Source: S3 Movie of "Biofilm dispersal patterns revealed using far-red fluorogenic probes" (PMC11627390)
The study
The authors label Vibrio cholerae with a fluorogen-activating protein and a far-red dye, a signal that does not depend on oxygen, and use it to follow single cells in biofilms through the phase when cells may leave (dispersal).

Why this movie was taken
It is the representative timelapse of a mutant lacking cheY3 (called ΔcheY), one of several mutants compared with wild type. CheY is a response regulator that switches flagellar rotation; without it cells swim without reorienting. Cells carry the protein dL5 in the periplasm, labelled with MG-2P dye, so the cell periphery fluoresces (shown in magenta). The biofilm grew unperturbed in static M9 medium with glucose and casamino acids at 30°C and was filmed by spinning-disc confocal (100×). Left: one x-y slice. Right: x-z projection (side view). Z-stacks every 10 min; printed clock 00:00 to 12:40 h. Imaging began about 9.5 h after inoculation; whether clock zero is that moment or peak biomass is not stated. Scale bar 10 µm (left panel).

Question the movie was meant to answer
Without CheY, how does the biofilm change over these hours: do cells leave, when and from where, and how do the others move?

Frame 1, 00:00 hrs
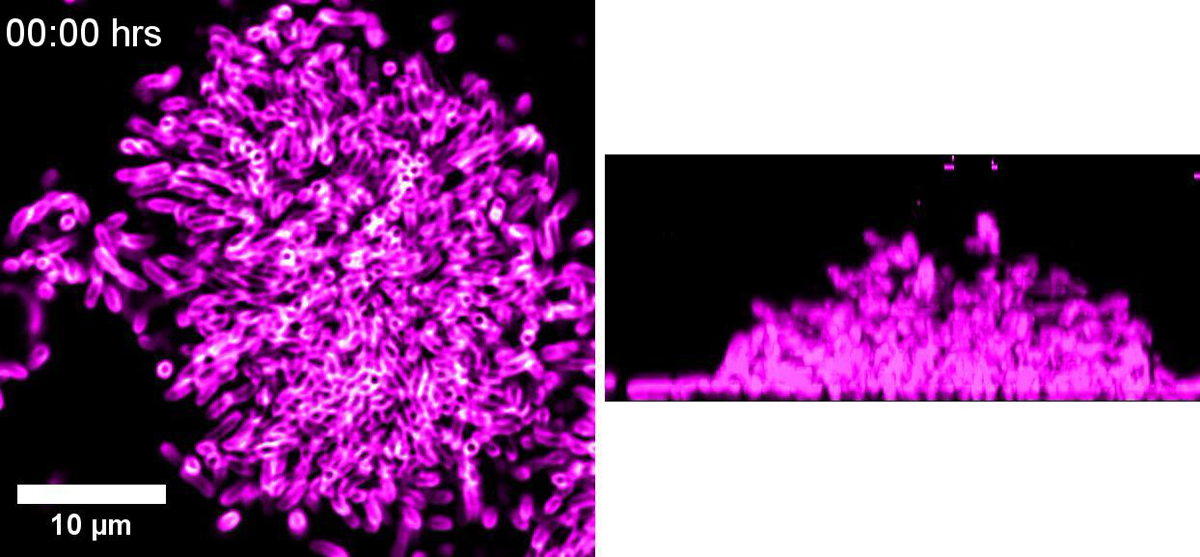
This is a *Vibrio cholerae* biofilm, a clonal colony whose curved rods are normally held to the surface and to each other by secreted matrix: Vibrio polysaccharide plus proteins such as RbmA, RbmC and Bap1. In other work, high cyclic-di-GMP sustains this matrix. Starvation and high cell density (quorum sensing) then reverse the programme: adhesins and matrix are cut, and cells swim out on their polar flagellum. Escape probably means threading a porous gel, where a blocked cell must reverse or turn. Without CheY3 the flagellum still drives swimming but the cell cannot reorient, so the movie tests whether loosened cells that cannot change direction still get out.

At clock zero the biofilm is densely packed and largely intact. Periplasmic dL5 outlines each cell, including those deep inside, where oxygen is probably scarce and GFP-type reporters could fail. Many central cells appear as rings, meaning they stand on end, while those at the rim lie flatter and splay outward, the order expected when growth pushes daughters outward from a crowded, anchored core. From the side the colony is a dome roughly 30 µm across, with a ragged top and a thin layer of surface-attached cells around its base. One frame cannot show whether any cell has begun to leave.

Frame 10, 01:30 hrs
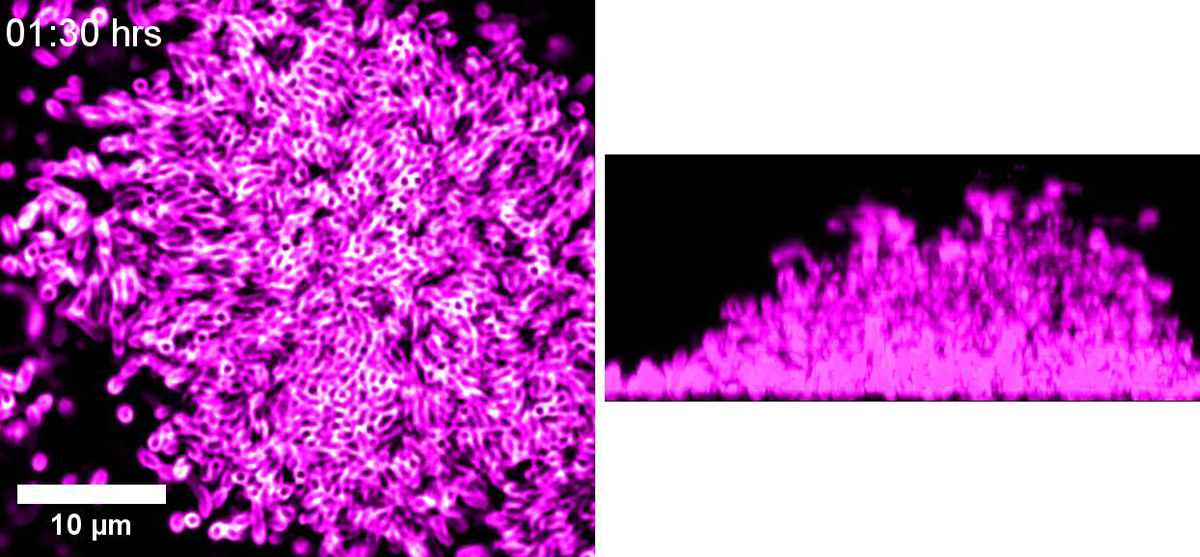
The biofilm is still growing: division and matrix-held packing outweigh any loss of cells. The dome rises by roughly a fifth and spreads steadily over its base, so its flanks now reach the small satellite cluster that stood apart and extend past the opposite edge of the field. Clock zero was therefore not peak biomass.

Inside, cells fill the dark gaps and appear shorter and more tightly packed, with more end-on rings in the core. Crowding probably tips some rods upright, and cells may also be dividing at a smaller size as nutrients run down; a single slice cannot separate these. The order is kept, with upright cells inside and splayed cells at the rim.

Clumps that looked detached above the dome become joined to it as the cells below pile up, so thin matrix probably tethered them. A few peripheral cells come and go between frames, but no region empties, so there is no clear dispersal yet and the ΔcheY escape defect remains untested.

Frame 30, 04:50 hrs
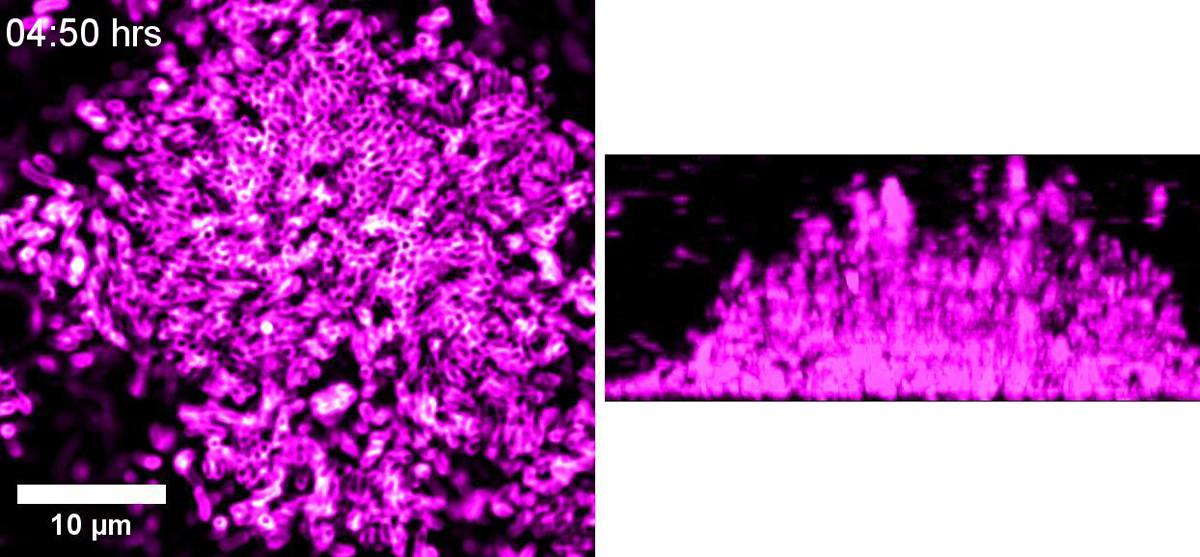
Growth gives way to dispersal. The crest reaches the top of the imaged volume by about 02:00, so its true peak height is unknown, and the cells fill the slice most densely at about 02:20. Loss then overtakes division first at the periphery: by 02:50 the outer third of the colony has lost about a tenth of its cell-filled area while the inner third is almost unchanged, and by 04:50 the outer loss is about twice the inner. From 03:10 to 03:40 the thinning becomes plain: the packed rim frays, dark gaps open between clusters on one flank, and the upper slopes break into ragged pillars and a clump that is cut off from the dome.

The core stays crowded with short, often end-on cells. Matrix and adhesins are probably being cut throughout, with rim cells freed first because fewer neighbours enclose them; stronger retention at the core is an alternative.

Brief streaks, each about one optical plane thick, appear in the fluid from about 02:10 and become common. They fit cells swimming past during the scan, so some ΔcheY cells are probably motile, though their origin is unknown. Persisting rim clusters could hold loosened cells that cannot reorient, or cells still bound by matrix.

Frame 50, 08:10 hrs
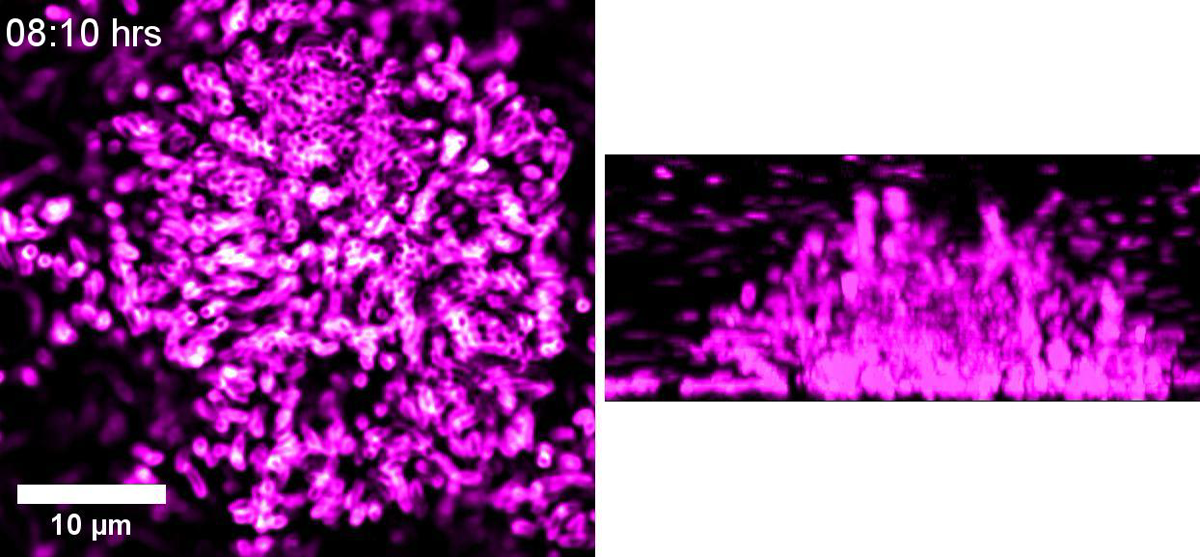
Dispersal continues from the rim into the interior, but it leaves a standing skeleton of cells. Loss proceeds at a roughly steady pace until about 06:30, slowing in the slice after 05:20 while the side view keeps thinning; the packed mass on the flank opens into separate radial files of rods and gaps appear between core cells. One tall pillar shortens and the flanks thin down toward the base layer. After about 07:00 the colony hardly changes: by 08:10 the cells still fill about 70% of the slice area they filled at its fullest, roughly half in the outer third and three quarters in the inner third. Short streaks in the fluid keep increasing, fitting a growing pool of ΔcheY swimmers, though not all need come from this colony.

Loss is patchy: tight islands of small, often end-on cells persist beside loosened regions of larger-looking rods. Matrix digestion is probably uneven, or some lineages hold together more strongly; departing small cells may also simply expose the larger ones.

Many remaining cells, including the outlying rim cluster, keep nearly the same positions from 07:00 to 08:10 despite open space beside them. That favours residual attachment over freely moving trapped cells, though a non-reorienting cell pressed into the gel could look equally still. In the wild-type movie of the same series only about 40% of the filled slice area is left at this clock time, so more ΔcheY cells stay, although this compares one colony of each.

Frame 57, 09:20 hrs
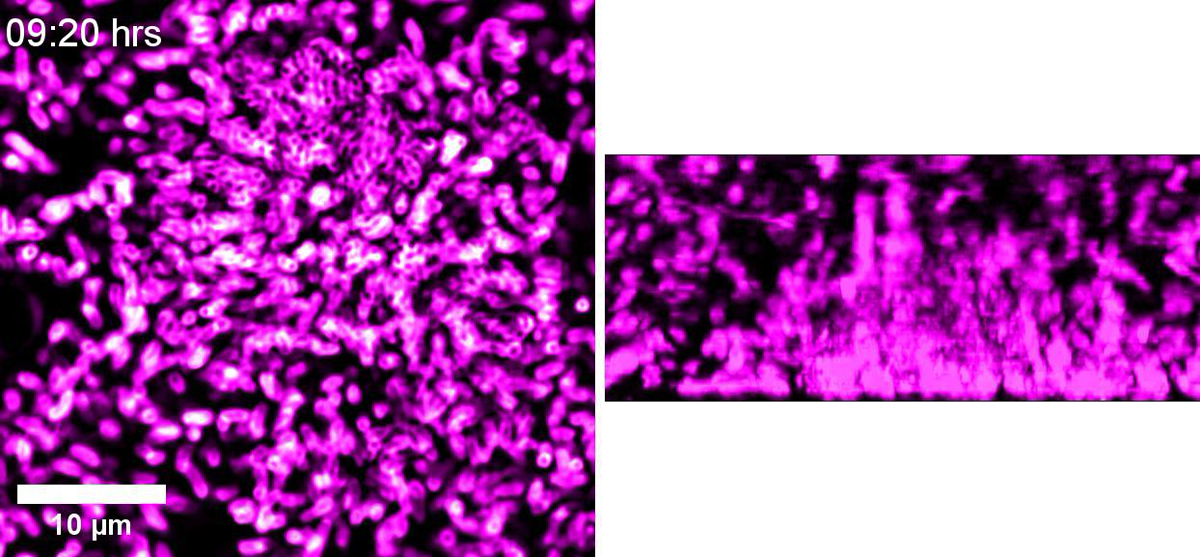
For about an hour the colony barely disperses, and then a crowd of cells abruptly surrounds it. Until 09:10 the core islands, radial files and outlying rim cluster hold their places; the clearest loss is the tip of one pillar, gone by 08:30. This slow phase supports a retained, probably still matrix-bound fraction.

By 09:20, within ten minutes, sharply outlined rods fill the fluid beside and above the dome; cell signal there jumps from about a sixth of the area to about two thirds. Division is far too slow to produce them, and the colony has not lost a matching number, since the core and twin pillars stay put.

Unlike the earlier one-plane streaks, many of the new cells span several optical planes, so they are nearly still during the scan. A similar crowd appears, within ten to thirty minutes, around the wild-type colony and around the ΔlapG, ΔrbmB and ΔrbmA colonies, at clock times between about 09:30 and 11:10. It is therefore not a chance raft nor an effect of losing CheY3. Free cells throughout the well probably slow or stop swimming, perhaps as energy runs out, and then sink or drift to the bottom, where slow cells also register more brightly; stirring of the well is an alternative. Their arrival now masks further escape from this colony.

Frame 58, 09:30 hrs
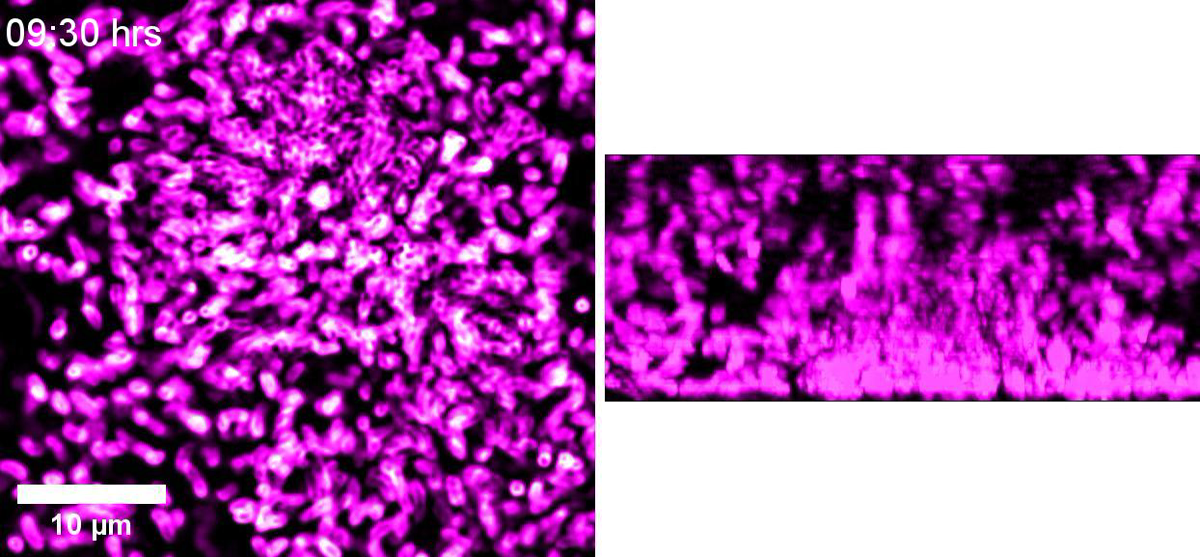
The newcomers are staying: the crowd that arrived by 09:20 is still here, and its cells seem to be moving more slowly. In the side view, cells scattered in the fluid beside the dome now appear as upright, overlapping bodies, and more of them lie near the surface layer on that flank. Because this view is a projection, such overlap does not show that the cells are linked. The thin streaks that crossed this fluid at 09:20 are mostly gone there, so fewer cells are moving fast enough to blur within a scan.

Most individual newcomers have changed place, so they are not firmly attached. Cells that have stopped swimming and drift or sink would probably behave this way; slow swimming, or gathering here because they cannot reorient, is an alternative, but the wild type gathers a similar crowd at almost the same time.

The resident colony hardly moves. The twin pillars, a lone end-on cell at the rim and several core cells keep their positions, which supports residual attachment. The tightest core island looks slightly less ordered, but one interval cannot separate loosening from a small focus shift.

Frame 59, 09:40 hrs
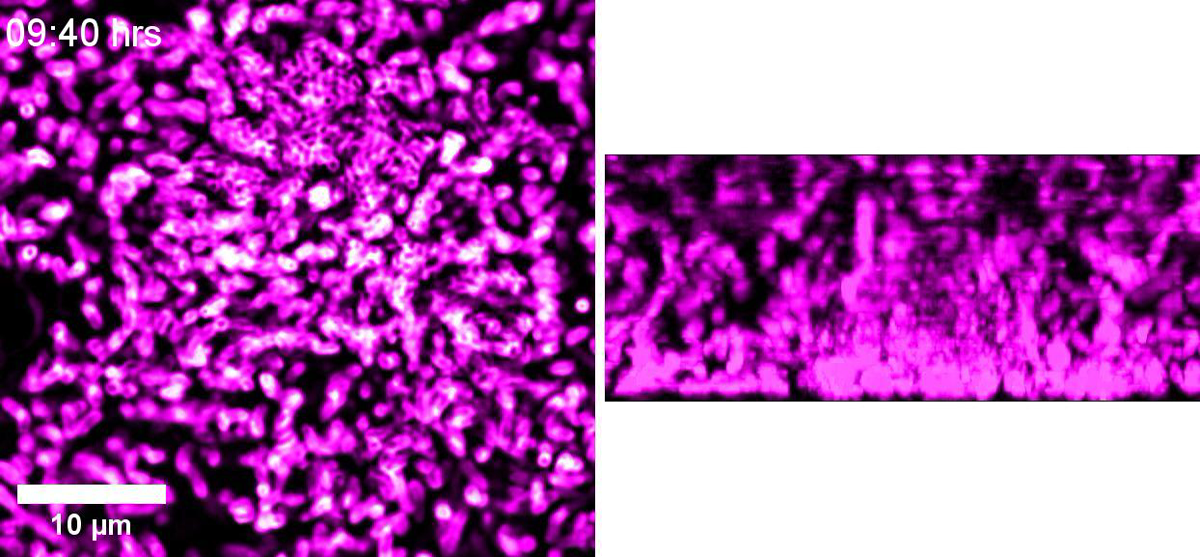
The newcomers keep moving around the colony without settling into it. On the outer flank their overlapping bodies rearrange, and a denser mound stands on the base layer where there was less before; no cell can be followed downward, so cells arriving sideways, or overlapping in projection, explain it as well as sinking. Above them, discrete cells give way to faint horizontal smears, the sign of movement between optical planes. The slowing noted at 09:30 therefore holds mainly near the base. Swimming or passive drift could both produce the smears.

The resident colony loses one visible piece: the upper part of one of the twin pillars disappears, while its lower half and the whole of its partner still stand. The tip probably broke away as a small cluster once its matrix weakened, perhaps jostled by the crowd, although it could have bent into its neighbours. The lone end-on rim cell, the adjacent rim cluster and several core cells stay in place, so the retained fraction remains mostly anchored, whether by matrix or by wedging.

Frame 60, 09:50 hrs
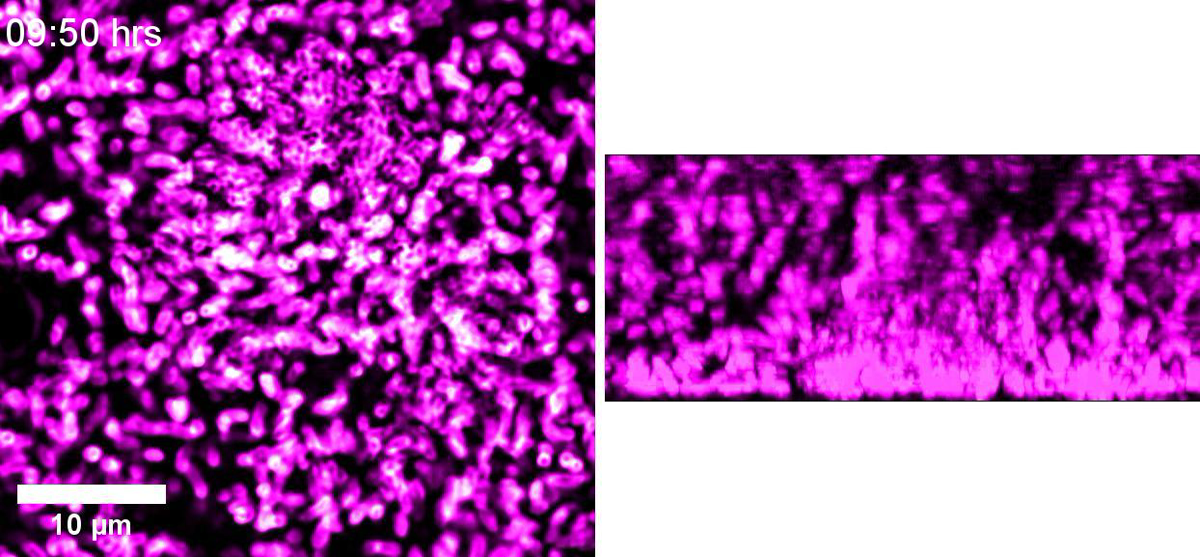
The newcomers remain loose and mobile, while the resident colony holds. On the outer flank, the mound seen at 09:40 has broken up into separate cells and small clumps, and the base layer there is lower again, so the mound was a passing gathering and any links among these cells are probably weak and remade within minutes. Higher on that flank, discrete, often slanted bodies replace the faint smears, so these cells now move slowly enough to span several optical planes. Slow drift during the scan could produce the slant as easily as true cell tilt.

In the resident colony, the taller pillar, the lower half of its partner, the lone end-on rim cell and the neighbouring rim cluster stay put, even as cells around them exchange. A current strong enough to move the crowd would probably sweep away unattached cells, so this strengthens the case for residual anchoring. The frames show no clear new escape from the core.

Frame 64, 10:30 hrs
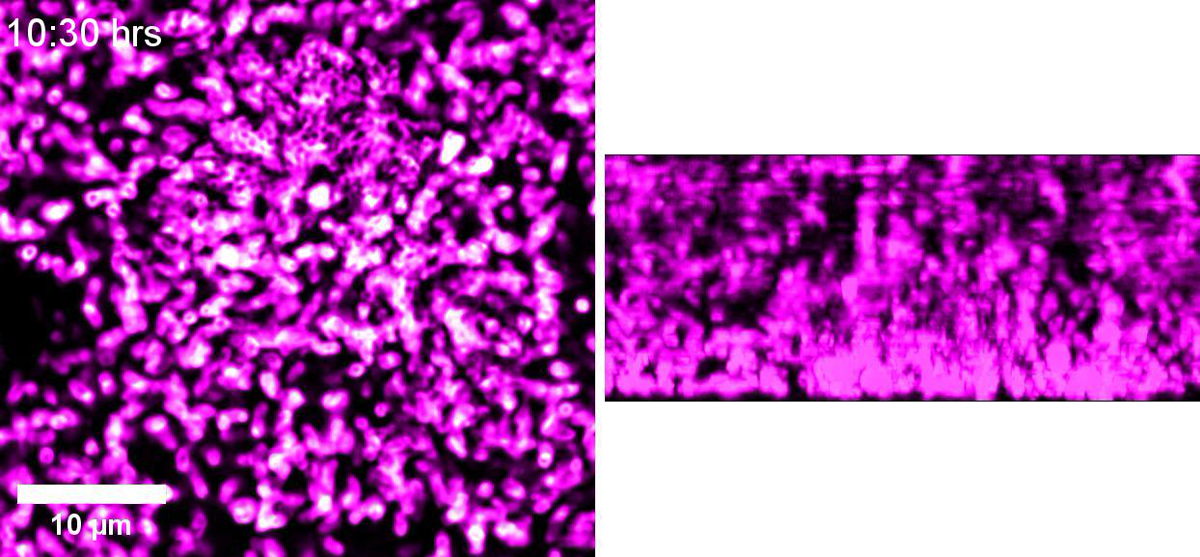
The fluid around the colony is a mobile crowd of cells, while the resident fraction stays fixed. Free cells in the fluid reshuffle almost completely every ten minutes. At 10:20 they break into thin streaks through most of the upper volume, so many are moving during the scan; by 10:30 they fill the space above and beside the dome more evenly. Earlier slowing therefore did not last, which fits loosely dispersed cells that still swim at times or are stirred by flow better than a layer that has sunk and come to rest. Cells also thicken the surface layer on the outer flank by 10:20, but similar build-up was lost before.

The taller pillar, the lone end-on rim cell, its neighbouring cluster and the tight core islands hold position, so no clear escape is visible. A cell-poor wedge along the dome's outer slope persists while cells crowd around it. Leftover matrix probably excludes them there, though chance or local flow could do the same.

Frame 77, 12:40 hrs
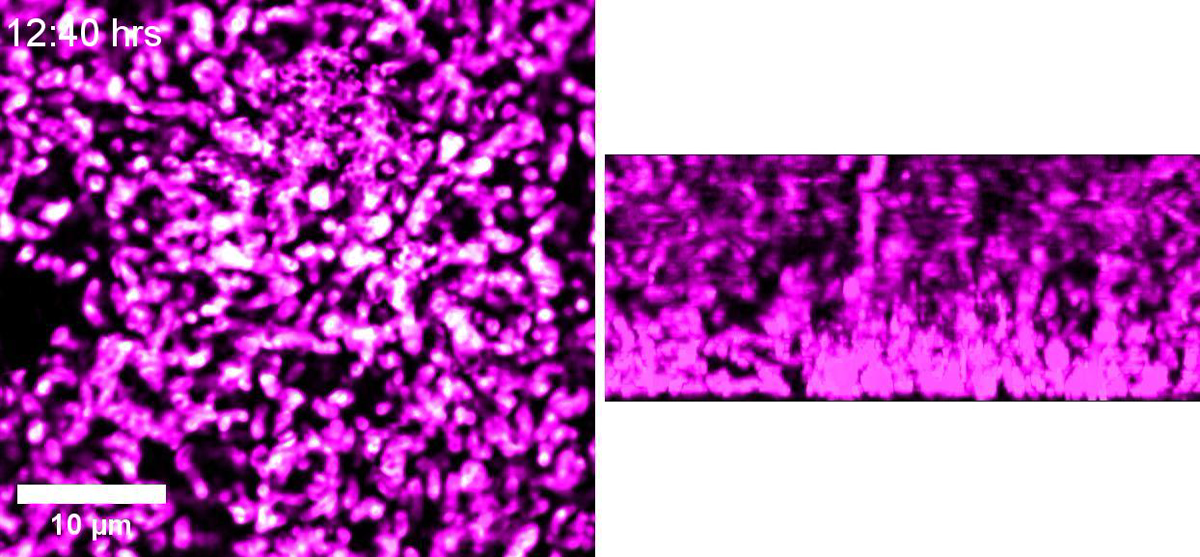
The resident colony has nearly stopped dispersing, while a mobile crowd keeps turning over around it. For about two hours the rim cluster, several core cells and the compact island of small cells hold place, with at most slight coarsening at the island's edge; two intensely labelled core bodies move by no more than a few tenths of a micrometre. Free cells outside reshuffle between frames, and their streaks in the fluid strengthen and weaken, so motion continues without steady settling.

At 12:40 a thin, curved strand sits above the taller pillar and reaches the top of the imaged volume. Cells may have stuck to the pillar, or passing cells may overlap it in projection; one frame cannot tell.

A round pocket beside the rim cluster stays free of cells while they stream past. It was already dark and edged by a curved, labelled outline at the start, so it is probably an unlabelled body rather than space left by digested matrix.

ΔcheY cells therefore leave from the rim inward, between about 02:30 and 06:30, and a substantial fraction stays. The wild-type colony in the same series keeps less of its slice, yet its remaining cells are just as still. Stillness alone therefore cannot separate matrix binding from blocked escape; what differs is how many cells are left.

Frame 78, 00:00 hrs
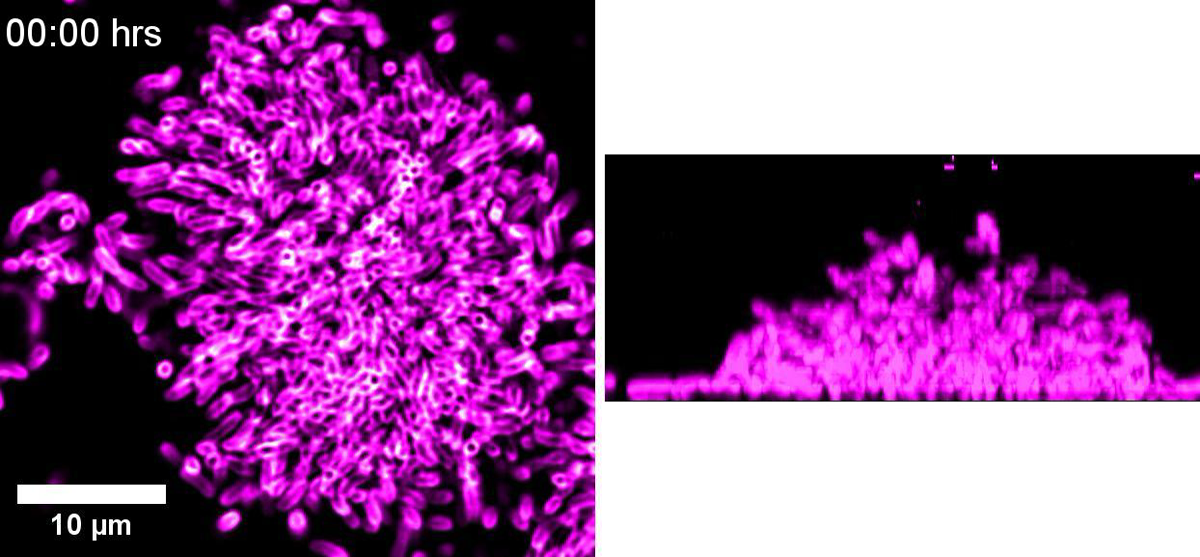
The clock has returned to zero, so the movie has looped: the intact dome is the starting colony again, not a regrown one, and no biology happened between these two frames.

Set side by side, they show the net change. The tall dome has become a lower, uneven bed with one thin strand above it, and the radial order of outward-splayed rods is largely lost, though newcomers mixed into the slice hide some of what remains. Periplasmic dL5 outlines long, hollow rods at the start; at the end many cells look short and filled in. Starving cells probably divided to a smaller size, but motion and blur from the surrounding crowd could also close the outlines.

The fluid differs just as strongly. At clock zero it is almost empty, with only a few specks smaller than a cell near the top of the volume, too small and blocky to count as swimmers. At 12:40 free cells fill it, so the space around the colony has gone from nearly cell-free to crowded.

